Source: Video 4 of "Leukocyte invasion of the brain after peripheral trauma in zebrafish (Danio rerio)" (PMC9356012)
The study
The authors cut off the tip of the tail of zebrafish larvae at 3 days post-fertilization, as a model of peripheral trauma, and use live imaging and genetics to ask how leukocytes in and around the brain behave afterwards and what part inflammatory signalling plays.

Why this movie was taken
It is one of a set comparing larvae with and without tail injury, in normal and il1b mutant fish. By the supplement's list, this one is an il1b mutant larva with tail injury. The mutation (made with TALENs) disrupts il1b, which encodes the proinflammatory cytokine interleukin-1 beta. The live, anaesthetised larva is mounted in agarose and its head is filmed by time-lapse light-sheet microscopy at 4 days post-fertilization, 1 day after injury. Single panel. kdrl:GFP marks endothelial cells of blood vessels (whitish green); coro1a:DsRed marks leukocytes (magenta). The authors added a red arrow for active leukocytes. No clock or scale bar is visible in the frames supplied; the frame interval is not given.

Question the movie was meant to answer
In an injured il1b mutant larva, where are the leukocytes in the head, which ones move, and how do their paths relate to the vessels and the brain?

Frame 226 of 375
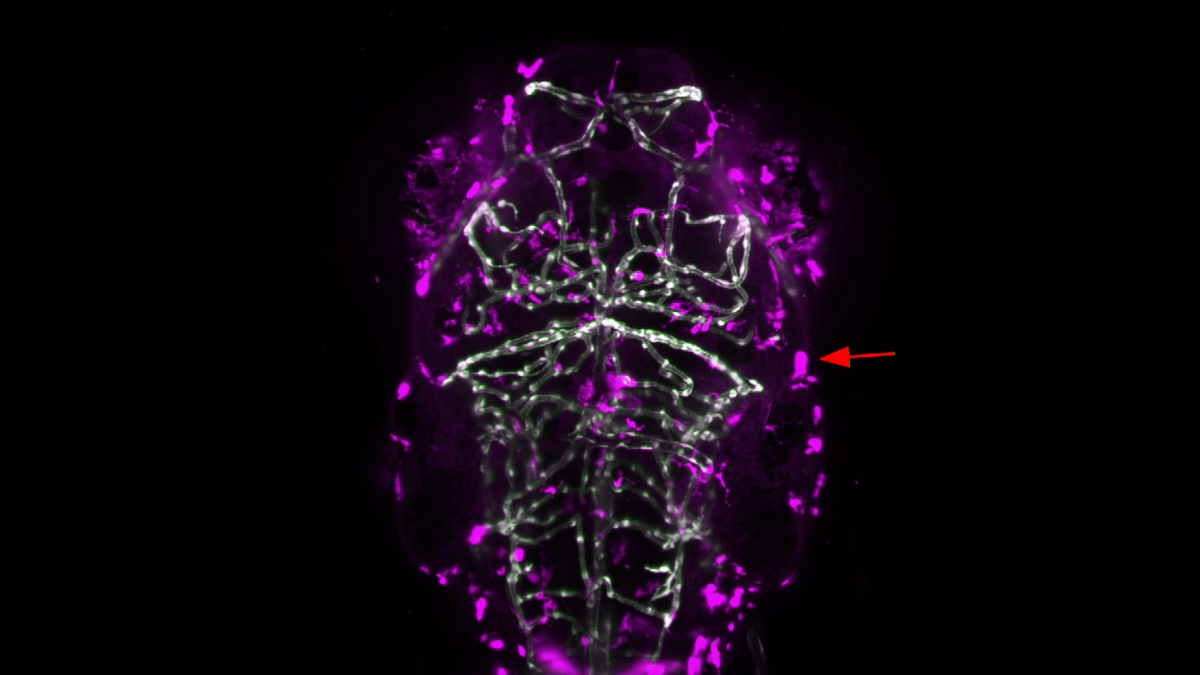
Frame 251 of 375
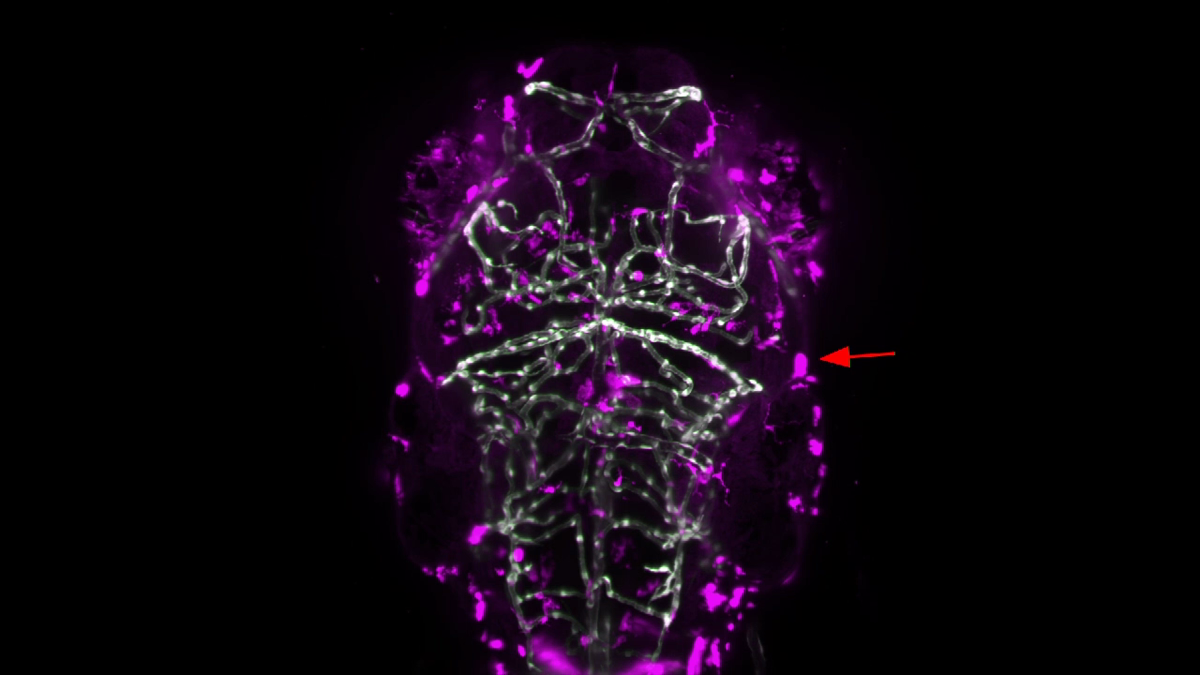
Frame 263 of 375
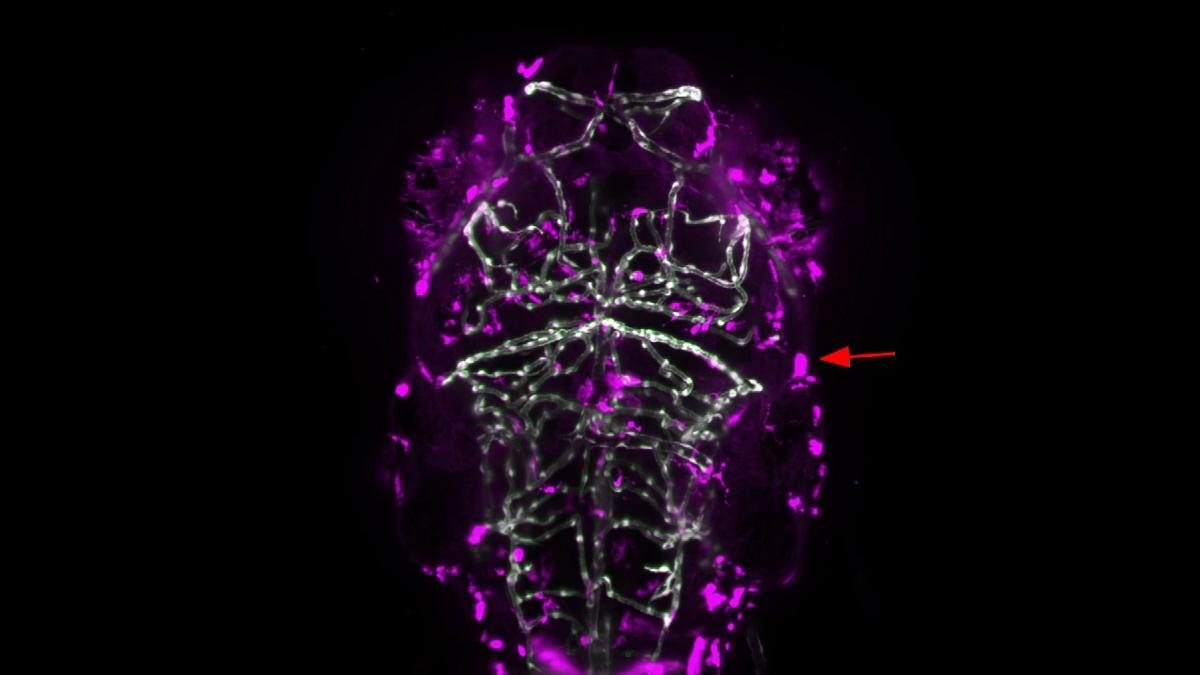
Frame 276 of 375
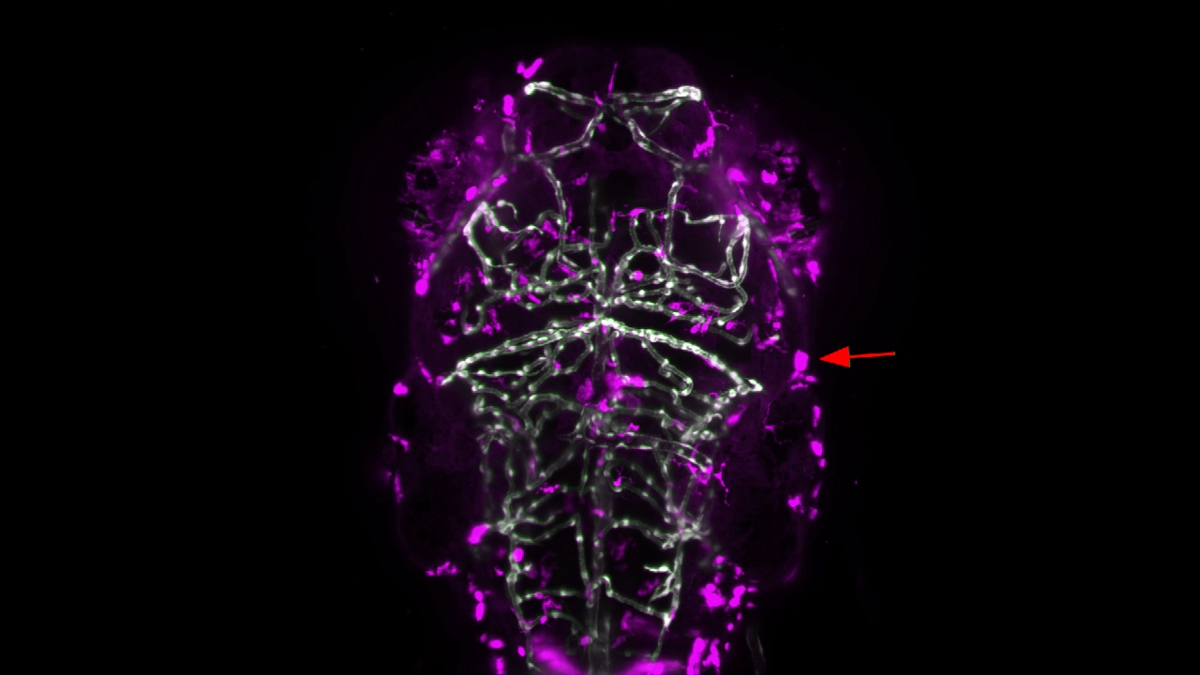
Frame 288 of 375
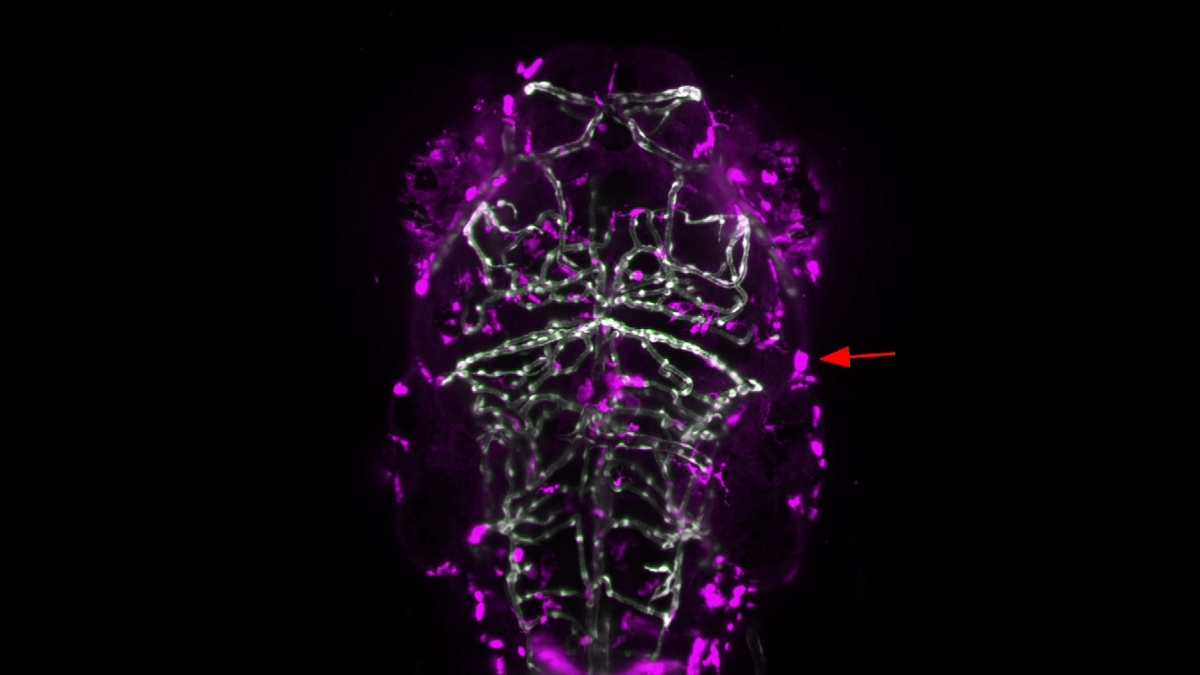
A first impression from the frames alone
One leukocyte leaves an otherwise static hindbrain cluster and follows the line of a vessel. Seen: the cluster is quiet for about 200 frames, then a blunt tip grows outward along a transverse vessel. A narrow link remains to about frame 301, and a gap is present by about frame 310–324. The separate body then edges further outward along the same vessel. The direction holds for the rest of the movie, unlike the reversals of many peripheral cells. Inference: a perivascular or meningeal macrophage may be using the vessel as a track, or a cell may be moving inside the lumen. This is sustained movement within the brain outline in a fish lacking il1b, so that cytokine is not strictly needed for a cell to leave the cluster. It is unknown why only one cell leaves, and why so late.

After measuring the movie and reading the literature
One immune cell creeps over a hindbrain vessel
In one injured fish larva lacking il1b, one immune cell out of one followed left a bright midline patch and crept about one body length outward over a small brain vessel; whether it used the vessel as a track or merely lay above it in the flattened image was not testable.

The decisive tests, depth through the vessel, a lumen marker, cell identity and a second injured mutant larva, cannot be run on these files. What follows concerns one cell in one fish.

The departure is real. After reducing 375 frames to 30 true time points and registering on the vessels, a blunt body pushes out of the midline patch from about frame 201. Its front advances about 2 px per time point without turning back, and it is free by about frames 314-338. A brightness or plane change at frame 301 coincides with the thinning of the link, but the front moves steadily through it.

The patch was not wholly quiet. Its bright column shortened from the rear and gathered at the vessel bend during roughly frames 130-210. The cell was thus probably moving already, and 'why so late' loses much of its force. The dim remainder is static and fading; static midline material also occurs in Videos 2 and 3.

The vessel link is weaker than it looks. The body is wider than the vessel (8.5-9.5 against 5-6 px) and 2-3 px to one side at tp22-28, though nearly centred by tp29-30. This favours a cell on or above the vessel over one in its lumen, but saturation and flattening prevent proof. A random-placement test favoured alignment (p 0.005-0.02), yet its mean distance of 0.92 px disagrees with about 2.3 px from the traced centreline, and the case was picked for looking aligned. I set it aside.

Other movies favour caution. In Video 6 a similar cell crosses vessels and ends in open space. In Video 2 arrowed cells wander over and between vessels. No comparable exit was seen in Videos 1 and 3. The exit repeats in 0 of 5 movies; movement over the hindbrain occurs in 2 of 5.

The paper describes vessel-independent entry, reports more active brain leukocytes in injured normal fish, and does not mention this cell. Movement of macrophage-lineage cells along the outside of vessels is known from the zebrafish eye (PMC8651297). What remains is an unremarked single example: a cell moved inside the brain outline of one il1b mutant. Chance overlap with the vessel is somewhat more likely than guidance by it, and no effect of il1b has been tested.

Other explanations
1. Free crawling that overlaps the vessel only in projection: about 45%, more likely than guidance. For: the arrowed-region cell in Video 6 crosses vessels and ends in open space, 0-29% of its pixels on a mask covering 24.5% of the area, centre 2-88 px from a vessel line; in Video 2 arrowed cells wander over and between vessels. Against: random-placement test in a check, now distrusted.
2. Movement inside the lumen: about 20%. For: elongated form, nearly centred at tp29-30, green segment signal 38-45 without a step. Against: width 8.5-9.5 against 5-6 px, off-centre at tp22-28.
3. A separate cell at another depth emerging from beneath a static, partly autofluorescent patch: about 20%, compatible with 1 and with guidance. For: midline material is static and fading (136 to 100) and static midline material occurs in Videos 2 and 3. Against: the bright column shifts continuously into the departing body.
4. Drift, focus or repeated-frame artefact: under 3%. The advance starts about 90 frames before the frame 301 change and survives registration.

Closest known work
Nearest opened: PMC8651297. Microglial precursors move along the surface of ocular hyaloid vessels in kdrl:EGFP zebrafish at 30-36 hpf. Same: macrophage-lineage cells and vessel surfaces, live. Differs: eye, earlier stage, normal il1b, association shown in many cells and weakened when vessels regress. Left as new here: only a single unrepeated example in the hindbrain of one il1b mutant larva, without proof of guidance.
PMC9356012 (source, opened): leukocytes roam inside the brain of injured normal fish (Fig. 4d, Video 6). Same region and similar blunt cell; differs in genotype and in that cell not keeping to vessels.
Seen only as abstracts: PMC5423774 (perivascular cells on zebrafish brain vessels), PMC11661168 (perivascular macrophages and wound signals), PMC12339728 (cancer cells moving on the outer surface of zebrafish cerebral veins).

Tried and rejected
Front tracking on raw red: failed because vessel signal is white and appears in red; replaced by red-minus-green and by subtraction of pre-exit frames. Random-placement p values: distrusted, because the skeleton distance (0.92 px) disagrees with the direct trace (about 2.3 px). Vessel-mask overlap alone: weak (36-48% against 22%). Vessel plugging: green in the segment is 38-45 with no step on arrival. Micrometres and minutes: not recoverable from the movie.

